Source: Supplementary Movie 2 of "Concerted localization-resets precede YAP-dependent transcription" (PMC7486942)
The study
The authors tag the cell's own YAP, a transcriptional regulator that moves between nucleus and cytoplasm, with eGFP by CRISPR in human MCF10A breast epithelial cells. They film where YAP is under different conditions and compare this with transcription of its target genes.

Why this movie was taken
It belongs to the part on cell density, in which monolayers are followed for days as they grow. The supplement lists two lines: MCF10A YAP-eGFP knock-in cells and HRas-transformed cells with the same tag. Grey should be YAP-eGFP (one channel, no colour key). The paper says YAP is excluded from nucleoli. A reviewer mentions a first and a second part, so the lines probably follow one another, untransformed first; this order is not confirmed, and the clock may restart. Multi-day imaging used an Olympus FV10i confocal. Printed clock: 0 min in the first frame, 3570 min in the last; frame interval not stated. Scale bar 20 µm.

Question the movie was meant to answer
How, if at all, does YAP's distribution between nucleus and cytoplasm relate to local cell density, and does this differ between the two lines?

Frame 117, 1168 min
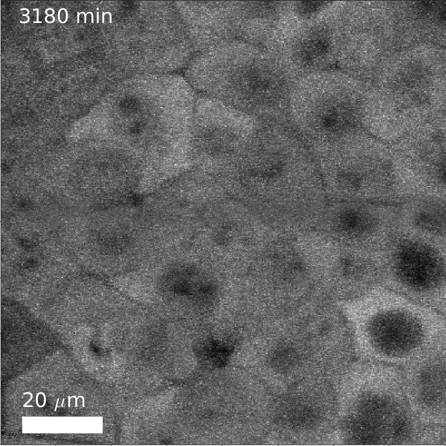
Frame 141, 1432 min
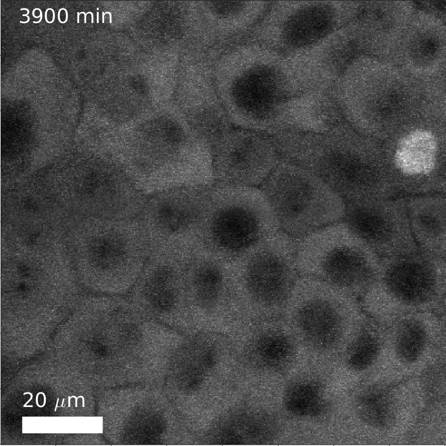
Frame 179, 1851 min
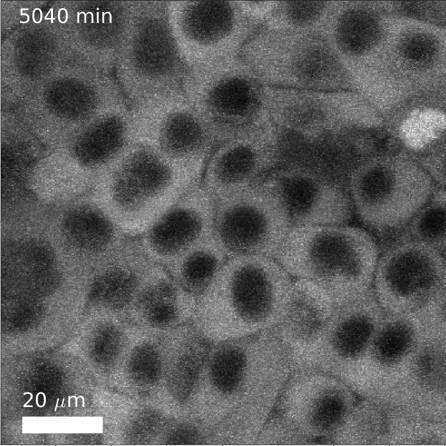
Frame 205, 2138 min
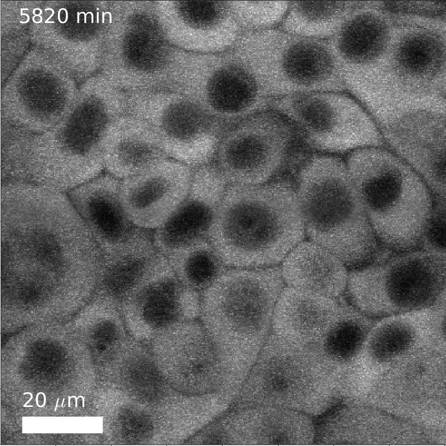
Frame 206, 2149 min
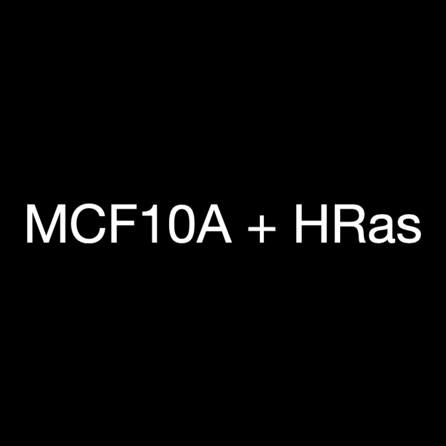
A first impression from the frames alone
YAP exclusion may deepen in the hours before mitosis. Seen: several parental nuclei look darkest, with brighter cytoplasm, shortly before the cell rounds. One packed-side nucleus is nearer even at 2850-2880, falls to about a quarter of cytoplasm by 3150 with bright cytoplasm, and a cell at that place rounds by 3270. A central nucleus is moderately dark at 3180, very dark at 3330, and the cell rounds by 3480. The two cells that divide at 5610-5640 have mottled grey nuclei at 5040-5250 and darker ones at 5550. Known: mitotic rounding lowers spreading and adhesion, and LATS activity changes with tension and the cell cycle. Inference: a G2 or pre-rounding rise in YAP export or retention may add to the crowding effect, so some apparent reversals would be cell-cycle phases. Main alternative: pre-mitotic cells become taller, so an optical section through the nucleus contains less blurred cytoplasm and looks darker without real export. One enlarging cell refills instead by 5820, so the pattern is not universal.

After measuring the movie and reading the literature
Nuclear YAP often dips before crowded cells divide
In one crowding sheet of breast epithelial cells, 10 of 14 dividing cells lost more apparent nuclear YAP in their last hours than cells filmed at the same times, but the test is not matched for density or cell height, sparser cells mostly did not show it, and the paper already plots a small average fall before division.

Two tests this claim needs are missing: matching each dividing cell to neighbours of equal density, and a control for cell height. The first version of the test I did run was not significant (p=0.13). What follows is therefore a tendency in one field.

The question is whether parental MCF10A cells lose additional nuclear YAP before dividing, on top of the loss caused by crowding. Between about 2700 and 3500 min the sheet changes from nuclear to cytoplasmic YAP, and a burst of divisions falls in the same window. Any cell dividing then is likely to have darkened recently. I tracked 16 dividing nuclei and compared them with cells at the same frames that were not about to divide.

The central example holds up. Its nucleus drops from 0.80 to below 0.4 of the cytoplasm and stays there about 4.5 h until it rounds. The bright-cytoplasm cell falls from 0.8 to 0.2, but had dipped and recovered before. The late pair changes by only 0.08 and resembles its undividing neighbours. Across 14 comparable divisions, dividers fell by 0.20 and controls by 0.06; 10 of 14 fell more than controls (p=0.009). That version ends two cells one frame earlier, a choice made after seeing YAP flood back into their nuclei. Only 3 of 12 dividers exceed the 5% tail of placebo windows. Dark nuclei do not foretell mitosis, since several stay dark without dividing.

Sparser cells speak against a general rule: three of eight early divisions fall, and two of six in Movie 4, mildly. One Movie 4 cell dips about 3 h before rounding and recovers first, like the spontaneous fluctuations in Fig. 3.

The cause is untested. In most cells checked the cytoplasm brightens and the darkest nuclear pixels fall along with the nucleoplasm, as expected if a taller cell puts less blurred cytoplasm over its nucleus. Two cells (A and K) fit that less well. G2 timing, LATS activity and export are inference.

The source paper already plots the group effect without comment in the passages I read: in Fig. 7d,e mean N/C falls by about 0.1 over the 200 min before mitosis. Not plotted is the dense, YAP-excluded regime, where the fall here may be larger. The literature search was short, and a 2025 embryo paper on cell-cycle-associated YAP dynamics was seen only as a citation.

Verdict: about even odds that a pre-division fall beyond crowding is real here; it is variable, of unknown cause, and on average already visible in the authors' figure.

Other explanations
1) Chance overlap of crowding and spontaneous fluctuations with a burst of mitoses (about 35%). For: all 14 divisions A-N fall in f102-f127, as the sheet turns from nuclear to cytoplasmic YAP; A dips and recovers without dividing; Q5 moves between 0.5 and 1.1 without dividing; the paper documents such fluctuations. Against: same-frame controls fall less.
2) Optical thickness: pre-mitotic cells gather up, so less blurred cytoplasm overlies the nucleus (about 40% as main cause, given a real fall). For: the ring brightens in A, B, J, L and E, and in B, J, L and E the darkest nuclear pixels fall nearly as much as the nucleoplasm (L: nucleoplasm 0.73 to 0.45, darkest pixels 0.42 to 0.17). Against: in A nucleoplasm loses 0.35 and darkest pixels 0.15; in K the nucleus darkens while the ring also dims. The darkest pixels stand for nucleoli only while nucleoli are visible, so this test is weak both ways.
3) Display scaling, focus or bleaching (under 5% as full explanation): brightness varies between frames, but within-frame ratios and same-frame controls remove most of it.
4) Envelope breakdown: does not explain the darkening; it gives a one-frame nuclear brightening (H, I at f113, 1.05-1.12; S at f199).

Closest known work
PMC7486942 (source, passages and figures opened) is the nearest: same cells and tag; Fig. 7d,e plots a small pre-mitotic fall, Fig. 3 spontaneous dips. What is left as new: the behaviour of already YAP-excluded, crowded cells before division, and its size against same-time controls.
PMC8767199 (passages opened): mouse embryo "mitotic reset", daughters have nuclear YAP after division; concerns after, not before.
PMC12327801 (passages opened): live nuclear YAP across embryo cell cycles; no pre-mitotic fall in the passages read. It cites Chalifoux 2025 (PMC12153154, not opened), on cell-cycle-associated YAP dynamics, which may be closer.
PMC7617330 (passages opened): dense MDCK epithelia hold cells in a prolonged G2; no YAP localization in the passages read.
PMC5935996 (search listing only): drug-induced G2/M arrest with less nuclear YAP; not a normal cycle.

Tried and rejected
Darkest nuclear pixels as a blur standard: do not separate export from thickening. A very dark cell near f169-f170: fades and leaves the plane without rounding or two daughters, not counted. The outlined nucleus in Movie 4 (V5) dips to 0.68 about 3 h before it rounds but has recovered to about 1 first, so not a deepening into mitosis. Late pair S/U as strong cases: rejected, change only -0.08. Not run: z-depth control, inert marker, individual density matching, HRas divisions, blind or exhaustive choice of control nuclei.

